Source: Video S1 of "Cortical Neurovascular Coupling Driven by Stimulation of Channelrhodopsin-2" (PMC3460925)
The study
The authors inject a virus (AAV9-CaMKII::ChR2-mCherry) into the primary motor cortex of adult rats so that pyramidal cells carry the light-sensitive channel ChR2. Weeks later, under isoflurane, they stimulate with blue light (473 nm, 15 ms pulses) through a fibre while recording electrical activity and imaging the exposed brain surface, to compare neural activity with local blood signals.

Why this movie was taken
It shows the imaging for one stimulus duration, 4 s. Reflected light at 660 and 780 nm is converted into changes in oxy-haemoglobin (Hbo, upper left map) and deoxy-haemoglobin (Hbr, upper right map) in a region near the stimulating site. Colour bar: -10 (blue) to +10 µM (red), green about zero. Below, curves averaged over all pixels of the region: Hbo dark red, Hbr blue (the axis label names only Hbr), in µM against time. The printed clock runs from 0 to 70 s, with a 'Stim on/off' label; a blue bar on the plot marks stimulation. No spatial scale is given.

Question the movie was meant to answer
Do Hbo and Hbr change near the stimulating site with this light stimulus, and if so in which direction, when and where?

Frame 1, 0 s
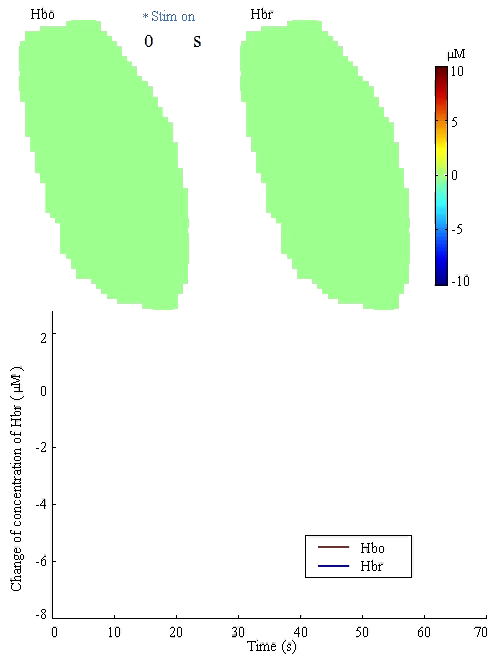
The tissue here is the exposed surface of rat motor cortex, where pyramidal neurons carrying ChR2 sit among interneurons, astrocytes and a bed of pial vessels and capillaries. Blue light opens ChR2, a cation channel, so these neurons should depolarise and fire, releasing glutamate and recruiting their neighbours. In other work, active neurons, interneurons and astrocytes release signals such as nitric oxide, prostaglandins and potassium that relax arteriole smooth muscle. Blood flow then usually rises more than oxygen use, so Hbo climbs and Hbr is washed out. The opposite is also possible: constriction would lower local blood volume, and oxygen use outpacing supply would raise Hbr. Isoflurane, which itself dilates vessels and dampens cortical activity, may alter the balance. The experiment asks which way the blood responds when the drive begins in pyramidal cells rather than in sensory input.

Stimulation is just being switched on, and no blood response is yet registered: both maps are uniformly at zero change and neither averaged curve has begun. That zero is a reference, not an absence of haemoglobin; resting vessels still hold both forms, but their pattern is subtracted out. The frame therefore cannot tell us the resting oxygenation, or whether the neurons have yet fired.

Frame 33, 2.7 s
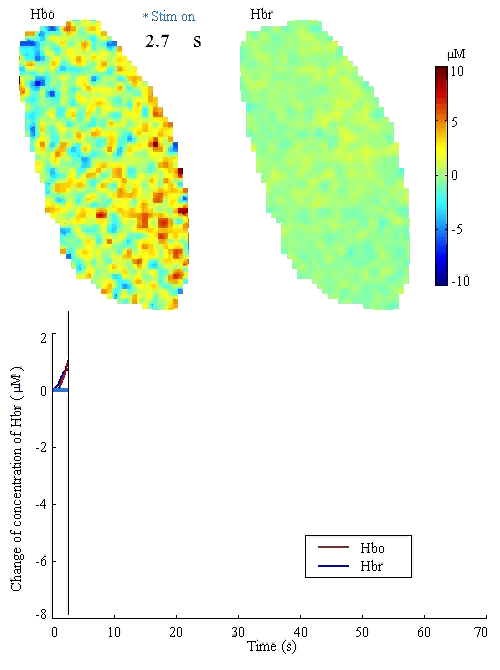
Blood in the stimulated cortex is already responding while the light is still on, and both forms of haemoglobin rise at first. Hbr leads, climbing within about the first second while Hbo lags near zero; Hbo overtakes it at about 2.2 s and reaches about 1.1 µM at 2.7 s. Hbr has crested by then, at about 0.75 µM near 2.3 s, and is just turning down. The early Hbr lead fits firing neurons drawing oxygen before fresh arterial blood arrives, an "initial dip" in oxygenation whose existence is debated (PMC6212489). A gain in blood volume would also raise Hbr, and total haemoglobin is increasing, so local vessels probably hold more blood. That argues against constriction as the dominant early response.

The two gains centre on different tissue. Hbo builds along one flank, most in its lower part, while the opposite edge stays near zero. Hbr rises most in the middle and upper part of that flank, the tissue its curve follows, and only by 0.1-0.2 µM along the opposite edge. In the lower flank, where Hbo is highest, Hbr has already slipped just below zero, perhaps the first sign of washout. Nearby arterioles or stronger neural drive could set this pattern, but neither is visible. Single-pixel Hbo speckle is mostly noise.

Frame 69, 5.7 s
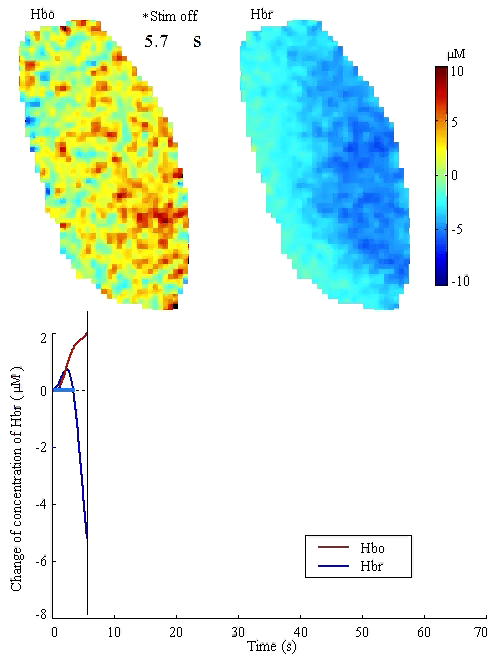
Fresh arterial blood now appears to be outpacing oxygen use, sweeping deoxygenated blood out of the stimulated cortex. Washout starts in the lower part of the responding flank, where Hbo gain was highest: Hbr crosses zero there by about 2.7 s, and at about 3.4 s in the middle of the flank, both before the light ends. The middle then overtakes, falling at roughly 2.4 µM/s to about -5.4 µM, against about -4 µM in the lower flank and -2 µM along the opposite edge. Supply therefore probably rises first in the lower flank and then most strongly higher up; which vessels feed it is not visible. Averaged Hbo keeps rising but slows, reaching about 2 µM. Hbr goes on falling after stimulation stops, as expected if arteriole relaxation and blood transit lag the neurons' firing.

The Hbr curve follows the middle of the flank, and about 98% of the mapped cortex has lost less; mapped Hbr averages about -3.4 µM. The earlier inference of growing blood volume holds only briefly: the mapped total peaks near 1.2 µM at about 3 s, and since about 4.5 s Hbr has lost more than Hbo has gained. Total haemoglobin may be falling, perhaps by venous emptying, or the two-wavelength conversion may misweight the two forms.

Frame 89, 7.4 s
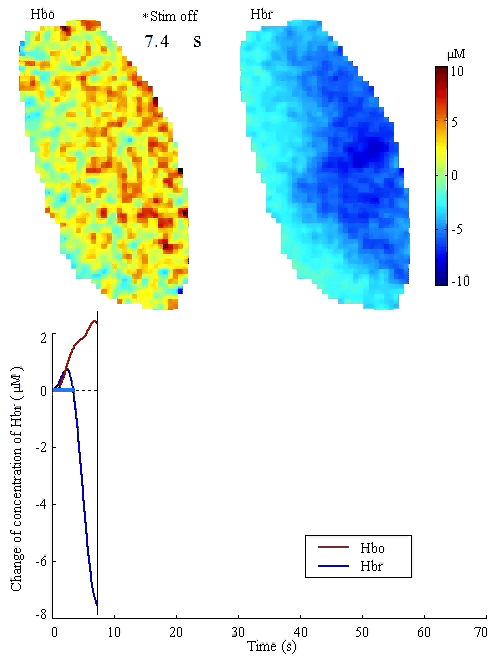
The washout of deoxygenated blood is reaching its limit, so extra blood supply is probably close to its peak about 3 s after the light ended. Hbr in the responding flank still falls, from about -5.4 to -7.6 µM on its curve, but its rate drops from over 2 to below 0.5 µM/s. Averaged Hbo crests near 2.4 µM at about 6.8 s and has just begun to fall. Arterioles probably approach maximal relaxation as dilating signals from the driven neurons fade; lower oxygen use after firing stops could also help keep Hbr low.

Hbr loss is deepest in one focus in the middle of the flank, at about -7.5 to -8 µM. The lower flank, which washed out first, has stopped falling at about -4.7 µM, and the opposite edge stays near -2.3. The focus is thus offset from the strongest earlier Hbo patch, perhaps because the supply rise spreads up the flank, where Hbo gain now extends too, or because Hbr loss shows best over draining venules and Hbo gain over arterioles; no vessels are resolved.

The Hbr curve matches this focus, so it should not be added to region-wide Hbo. Averaged over both maps, total haemoglobin is about -2 µM, and about -4 µM at the focus. Both fit poorly with dilation, so conversion bias and a real volume loss remain possible.

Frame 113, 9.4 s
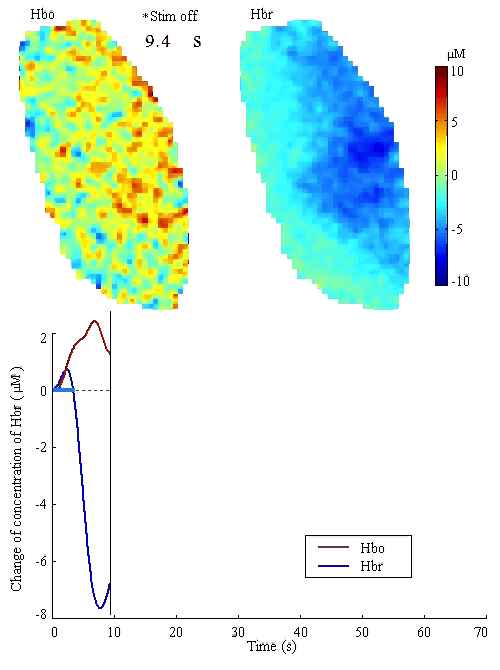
The supply surge has passed its peak and the stimulated cortex is starting to return toward baseline, about 5 s after its neurons lost their light drive. Averaged Hbo falls from about 2.3 to 1.3 µM. Hbr turns in sequence: over the whole region it bottomed at about 7.2 s, only 0.3-0.4 s after the Hbo crest, while the focus bottoms last, near -7.6 µM at 7.7 s, and recovers only to about -6.7. Arterioles are probably regaining tone, so arterial inflow drops and deoxygenated blood builds up again. The short regional lag gives little sign of a separate venous delay; the late turn of the focus may instead reflect a later or longer supply there, but flow is not measured.

Recovery runs ahead where the response was weakest and where washout came first. Hbr nears zero along the lower part of the opposite edge, Hbo falls to about zero along that edge, and the lower flank is back to about -3 µM. The focus keeps the deepest loss, so it probably keeps the strongest excess supply. The mapped total stays near -2 µM, leaving the volume question open.

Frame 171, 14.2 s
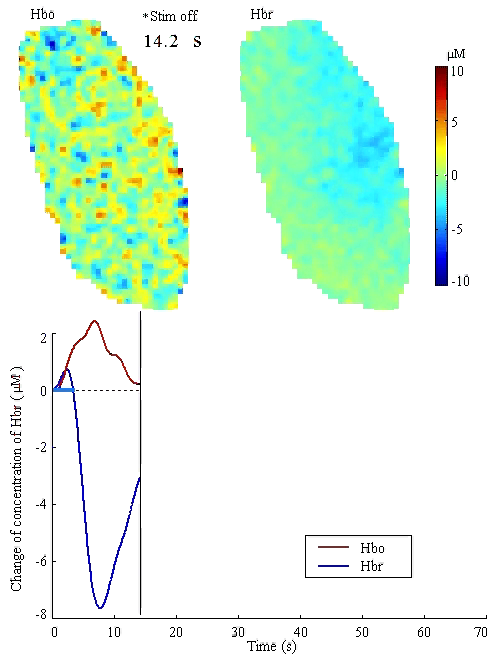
The excess blood supply is subsiding across the stimulated cortex, but oxygenation has not fully reset about 10 s after the light ended. Averaged Hbo pauses near 1.2 µM until about 11 s, then drops to about 0.2 µM and levels off. Hbr at the focus climbs steadily from -6.7 to -3 µM, at roughly 0.8 µM/s, about a third of the speed of its earlier fall. Arterioles have probably regained much of their tone, while modestly raised flow or low oxygen use still keeps Hbr down. The Hbo pause might reflect uneven arteriolar recovery, but could also be slow vessel fluctuation.

Hbr has nearly reset along the opposite edge and lower cortex, to about -0.4 µM. The focus shrinks in place to about -3 µM rather than spreading, consistent with locally sustained supply or venous drainage.

The mapped total haemoglobin recovers with the washout, from about -2 to -0.9 µM. Whatever lowered it, conversion error or a real loss of blood volume, therefore follows the Hbr change itself.

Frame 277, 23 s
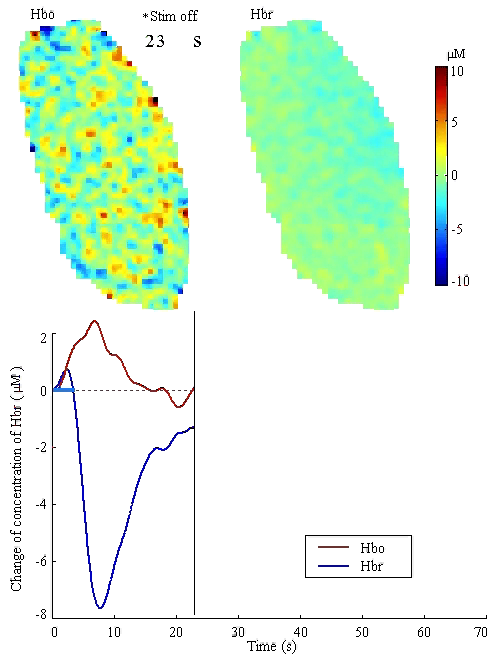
The stimulated cortex has nearly finished its vascular response, and a local Hbr deficit fades slowly about 19 s after the light ended. Hbr at the focus climbs from -3 to -2 µM by 17 s, stalls for about a second, then creeps to -1.3 µM. Averaged Hbo reaches baseline near 16 s, dips to about -0.6 µM at 20.5 s and is back at zero by 23 s.

During the dip Hbr rises as Hbo falls, which fits a brief drop in inflow. Arterioles may have tightened slightly past their resting tone; in mice, light-driven pyramidal cells can dilate pial arterioles and then constrict them (PMC12017770). Here, however, Hbo loss lies mainly at the upper end and along the opposite edge, with none clear at the focus. Slow spontaneous vasomotion or noise is therefore at least as plausible.

The Hbr focus loses its sharp centre by about 17-18 s but leaves a deficit in the same place: about -1.8 µM then and -1.1 at 23 s in the middle of the flank, with similar but weaker loss above it, while the lower cortex and opposite edge are near zero. The tissue that responded most thus resets last, probably through lingering extra flow or slow venous clearance.

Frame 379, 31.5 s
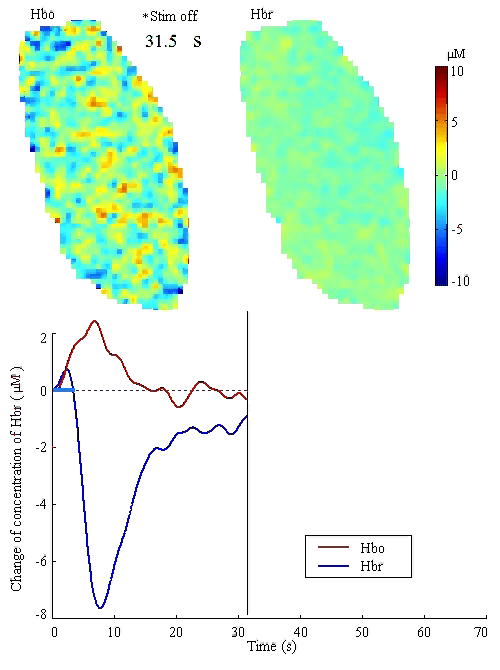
The stimulated cortex has settled close to rest about 27 s after the light ended, and small fluctuations and a residual, still local, Hbr deficit remain. Averaged Hbo rebounds to about 0.3 µM at 24 s, slips to -0.3 µM by 29 s and stays just below zero. This further weakens the post-stimulus undershoot reading of the 20.5 s dip, which now looks more like one of several small swings, probably from spontaneous changes in arteriole tone or residual noise.

Hbr at the former focus stops its steady recovery and ripples between about -1.2 and -1.5 µM until 29 s, then rises to -0.9 µM. The two forms sometimes move oppositely, but both dip near 29 s, so inflow changes alone do not explain every ripple.

The Hbr deficit fades without spreading: about -0.9 µM remains in the middle of the responding flank and somewhat less above it, against -0.1 to -0.2 µM in the lower cortex and along the opposite edge. This fixed pattern argues against uniform baseline drift. Slow venous clearance or lower oxygen use could explain it; lingering extra flow is less convincing without a clear Hbo surplus, though Hbo is too noisy there to exclude it.

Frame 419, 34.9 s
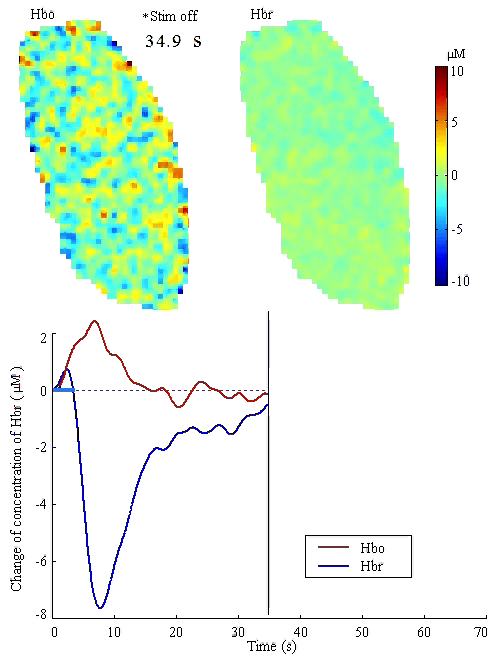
The stimulated cortex is clearing more of its Hbr deficit about 31 s after the light ended, so the plateau before 29 s was a pause in recovery rather than a new resting level. Hbr at the former focus holds near -0.9 µM until about 33 s, then rises to -0.5 µM. Averaged Hbo dips to about -0.4 µM near 32 s and returns to -0.1 µM, within the range of its earlier swings.

Both forms rise together over most of the last 1.5-2 s. Vessels may be refilling slightly, since a fall in inflow alone would tend to raise Hbr while lowering Hbo, but changes this small could also be vasomotion or noise.

The lower cortex now sits just above zero Hbr, at about 0.2 µM, while the middle and upper part of the responding flank keep about -0.4 to -0.5 µM. That lingering pattern fits slow venous clearance better than uniform baseline drift, though uneven drift remains possible.

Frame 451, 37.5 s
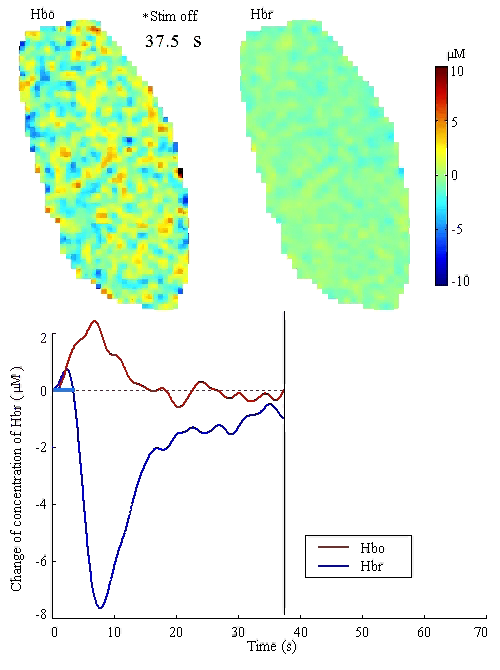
The stimulated cortex has not cleared its Hbr deficit for good: about 31 s after the light ended the recovery reverses. Hbr at the former focus crests near -0.45 µM at about 35 s and falls back to -1.0 µM. Averaged Hbo slips to about -0.35 µM near 36 s, then returns to zero.

Both forms fall together at first, which could mean slightly less blood in the vessels. Over the last second Hbo rises as Hbr keeps falling, as a small increase in inflow would produce. Recent Hbo dips come every 3.5-4 s. That is faster than vasomotion, usually centred near 0.1 Hz (PMC12285523), but much slower than breathing, with a cycle of about 0.9 s in an isoflurane-anaesthetised rat (PMC11979124). Smoothed residual noise, or breathing sampled too slowly, may contribute.

The renewed Hbr loss is faint and diffuse, reaching the lower cortex and the opposite edge as well as the formerly responding flank, which still carries the larger deficit. The new loss therefore looks like a region-wide fluctuation or drift on top of the fading local deficit, and slow local venous clearance cannot explain it.

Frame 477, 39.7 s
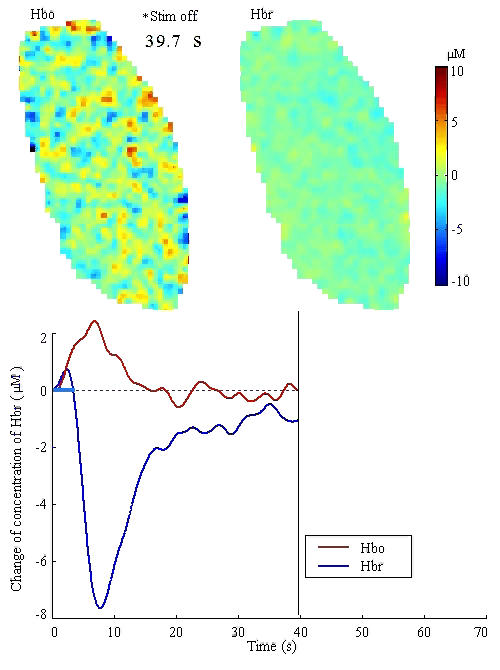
The stimulated cortex stays near rest about 35 s after the light ended, passing through one more small swing in blood oxygenation. Averaged Hbo rises to about 0.25 µM near 38.3 s and is back at zero by 39.7 s. Hbr at the former focus slows its fall, bottoms near -1.1 µM around 39 s and barely lifts.

This opposite movement, with Hbr turning slightly after Hbo, is what a brief increase in arterial inflow and then washout would produce, and extends the hint at 37.5 s. The Hbo crest comes about 4 s after the previous one, so it probably belongs to the same ongoing fluctuation rather than to a renewed response to the light. Around 34-35 s, however, both forms crested nearly together, so inflow alone does not drive every swing; blood volume changes or noise may contribute.

The Hbr deficit is still deepest along the flank that responded, about -1 µM at the former focus against -0.3 to -0.5 µM along the opposite edge and in the lower cortex. Since the 35 s crest, however, the loss has grown most in the lower flank, so the evoked focus is not re-forming.

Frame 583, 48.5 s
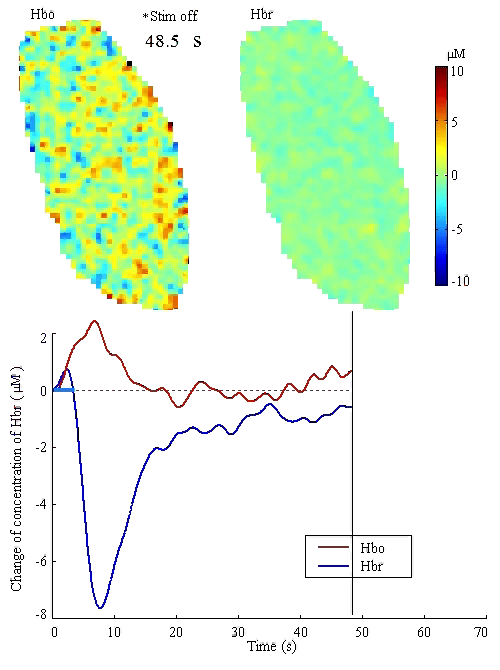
The stimulated cortex leaves its near-rest state and drifts upward in both forms of haemoglobin, 36 to 44 s after the light ended. Averaged Hbo climbs in steps, to about 0.6 µM near 42.3 s and 0.85 µM near 45 s, then eases to 0.5 and is back at 0.7 µM. Hbr at the former focus hovers near -1.1 µM until about 42.5 s, then rises to -0.55 µM by 47 s and holds, close to its 35 s level.

Because both forms gain, more inflow with washout alone does not explain it; vessels may be slowly holding more blood, perhaps through a spontaneous loss of arteriole tone under isoflurane. Baseline drift in the reflected light is equally possible. The Hbo gain is widespread but leaves its largest surplus along the flank that responded to the light, while the opposite edge only returns to zero. Hbr rises there rather than washing out, so a delayed local response to the light is unlikely. The local Hbr deficit shrinks further, to about -0.45 µM at the former focus against about -0.1 elsewhere.

The Hbo crests still come every 3-4 s, now on a rising baseline, so the 38.3 s crest may have been the start of this drift rather than just one more swing.

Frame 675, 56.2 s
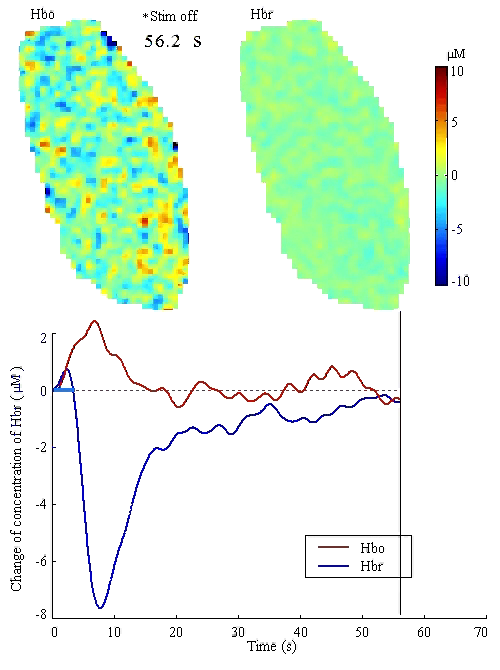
The stimulated cortex loses its late oxygenation surplus, and both forms of haemoglobin end slightly below baseline about 52 s after the light ended. Averaged Hbo falls from 0.7 µM to zero by about 52 s, bottoms near -0.45 µM at 54 s, lifts briefly and ends near -0.35. Hbr at the former focus rises from -0.55 to about -0.15 µM near 53.5 s, its smallest deficit since washout began, then slips to -0.4.

Until about 54 s this opposite movement fits a modest fall in arterial inflow, probably as arterioles regain tone. Since Hbo loses more than Hbr gains, blood volume may also fall slightly. The joint rise at 48.5 s was therefore temporary, which weakens the steady-drift explanation for Hbo and favours slow vasomotion, though reversible drift remains possible.

Hbo loss is widespread but strongest in the middle and upper part of the formerly responding flank, where the late gain had been large, while the lower cortex keeps scattered gains. The local Hbr deficit on that flank becomes indistinguishable from the surrounding cortex at about 52 s, some 48 s after the light ended. What remains of the deficit is region-wide.

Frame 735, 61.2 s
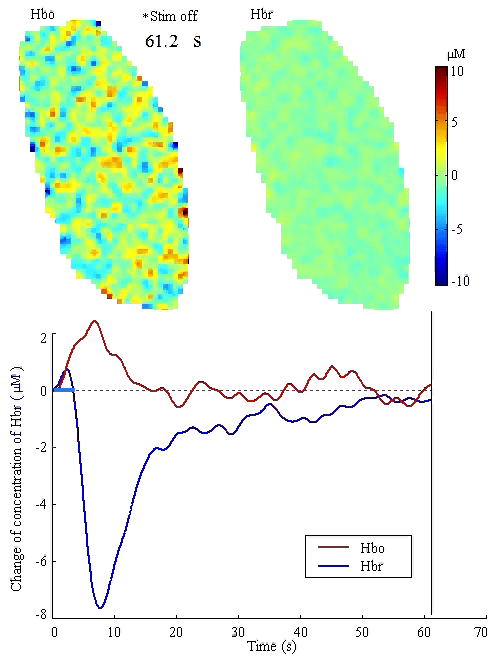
The stimulated cortex regains its Hbo while Hbr stays almost steady, about 57 s after the light ended. The small Hbo lift before 56.2 s was only a pause between two dips: averaged Hbo falls again to about -0.55 µM near 57.5 s, then climbs to 0.2 µM. Hbr at the former focus stays between about -0.25 and -0.4 µM, dipping only slightly as Hbo starts to recover.

Arterial inflow is probably rising a little, perhaps with a small gain in arterial blood volume, since strong washout would have lowered Hbr more. Noise in the Hbo conversion could also contribute. Hbo loss fades from much of the upper cortex and gains become scattered widely, with no focus re-forming, so this looks spontaneous rather than evoked.

The late unstimulated Hbo swings reach about a third of the evoked peak, whereas Hbr's remaining deficit at the former focus is only about 4% of its trough there. Hbr washout is therefore the clearer response to the light here.

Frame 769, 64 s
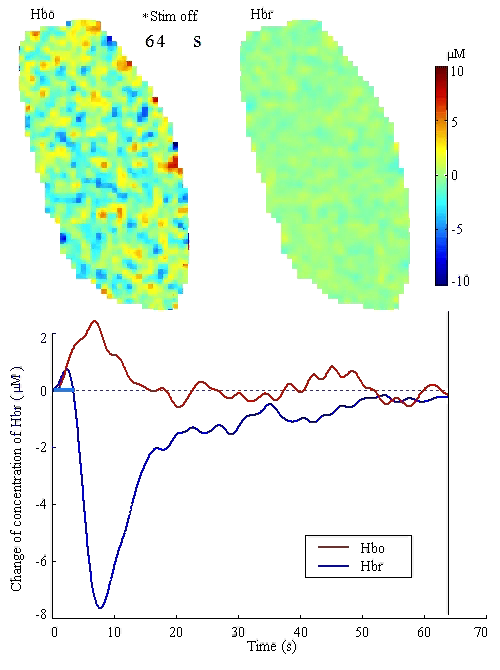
The stimulated cortex is back within about 0.2 µM of its starting level in both forms of haemoglobin, about 60 s after the light ended. The Hbo recovery seen at 61.2 s was brief: averaged Hbo crests near 0.2 µM around 61.5 s, then falls to about -0.1 µM. Hbr at the former focus rises slowly from -0.3 to -0.2 µM, close to its 53.5 s value, and over the mapped region as a whole it reaches zero.

This small opposite movement would fit arterial inflow easing slightly as arterioles regain tone, but it is no larger than the earlier unstimulated swings, so noise is also possible. The crest comes about 6 s after the small one near 55 s, longer than the earlier 3-4 s spacing, which weakens a strictly regular source and suits irregular vasomotion or smoothed noise better.

Hbr is now almost uniform, with no trace of the former focus. A small Hbo gain at the edge of the region is probably noise, since Hbr shows no matching loss.

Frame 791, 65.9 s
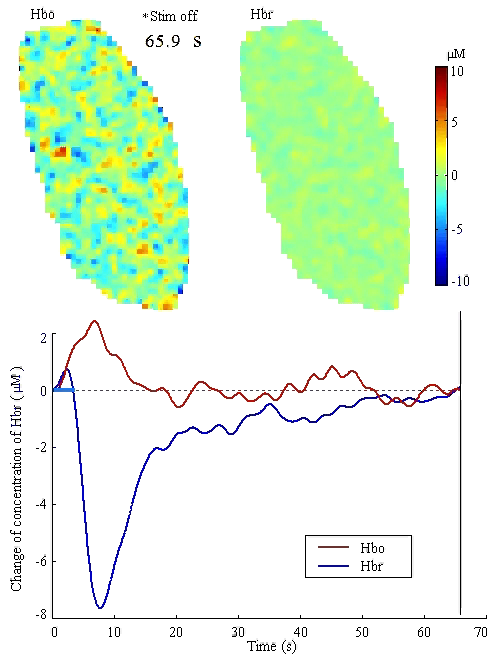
The stimulated cortex finally clears its Hbr deficit at the former focus, about 61 s after the light ended. Hbr there rises from -0.2 µM and crosses zero near 65.5 s, for the first time since washout began at about 3.4 s, about 2 s after the mapped region as a whole. The stall before 64 s was therefore only a pause. Averaged Hbo turns upward too, from -0.1 µM, to a tiny crest just above zero near 65.3 s, and both forms end within about 0.1 µM of zero.

This joint rise does not support the easing of inflow suggested at 64 s, which alone would raise Hbr while lowering Hbo. Vessels may hold very slightly more blood, but drift or smoothed noise could do the same at this size. One zero crossing also does not prove a stable reset, since Hbr has reversed before.

Hbr is even across the cortex, with no focus. The Hbo gain at the region's edge has disappeared and isolated speckles appear elsewhere without matching Hbr loss, supporting the noise reading.

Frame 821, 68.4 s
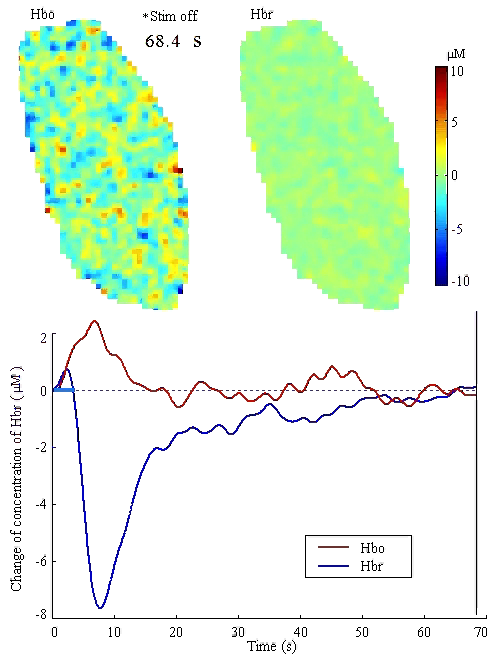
The stimulated cortex holds close to its starting oxygenation about 64 s after the light ended, so the clearance of the Hbr deficit at 65.9 s now looks more secure. Hbr at the former focus stays about 0.1 µM above zero rather than reversing, and mapped Hbr agrees, at about 0.2 µM. Averaged Hbo, just past its tiny crest, falls to about -0.15 µM by 67 s and nearly levels off.

The joint rise at 65.9 s was therefore brief and gives little support for blood-volume gain. The small opposite shift could mean slightly less arterial inflow, but it is within the range of noise. Hbr stays even across the cortex, and the Hbo speckles have no matching Hbr pattern.

The lasting signature of this trial is early, focal Hbr washout with a smaller Hbo gain, followed by recovery over about a minute. ChR2-driven neurons probably caused it. Blue light alone can dilate arterioles in mice without ChR2, but that effect was blocked by isoflurane (PMC5290324), the anaesthetic used here, so it is a less likely cause. This movie has no ChR2-free control to exclude it.

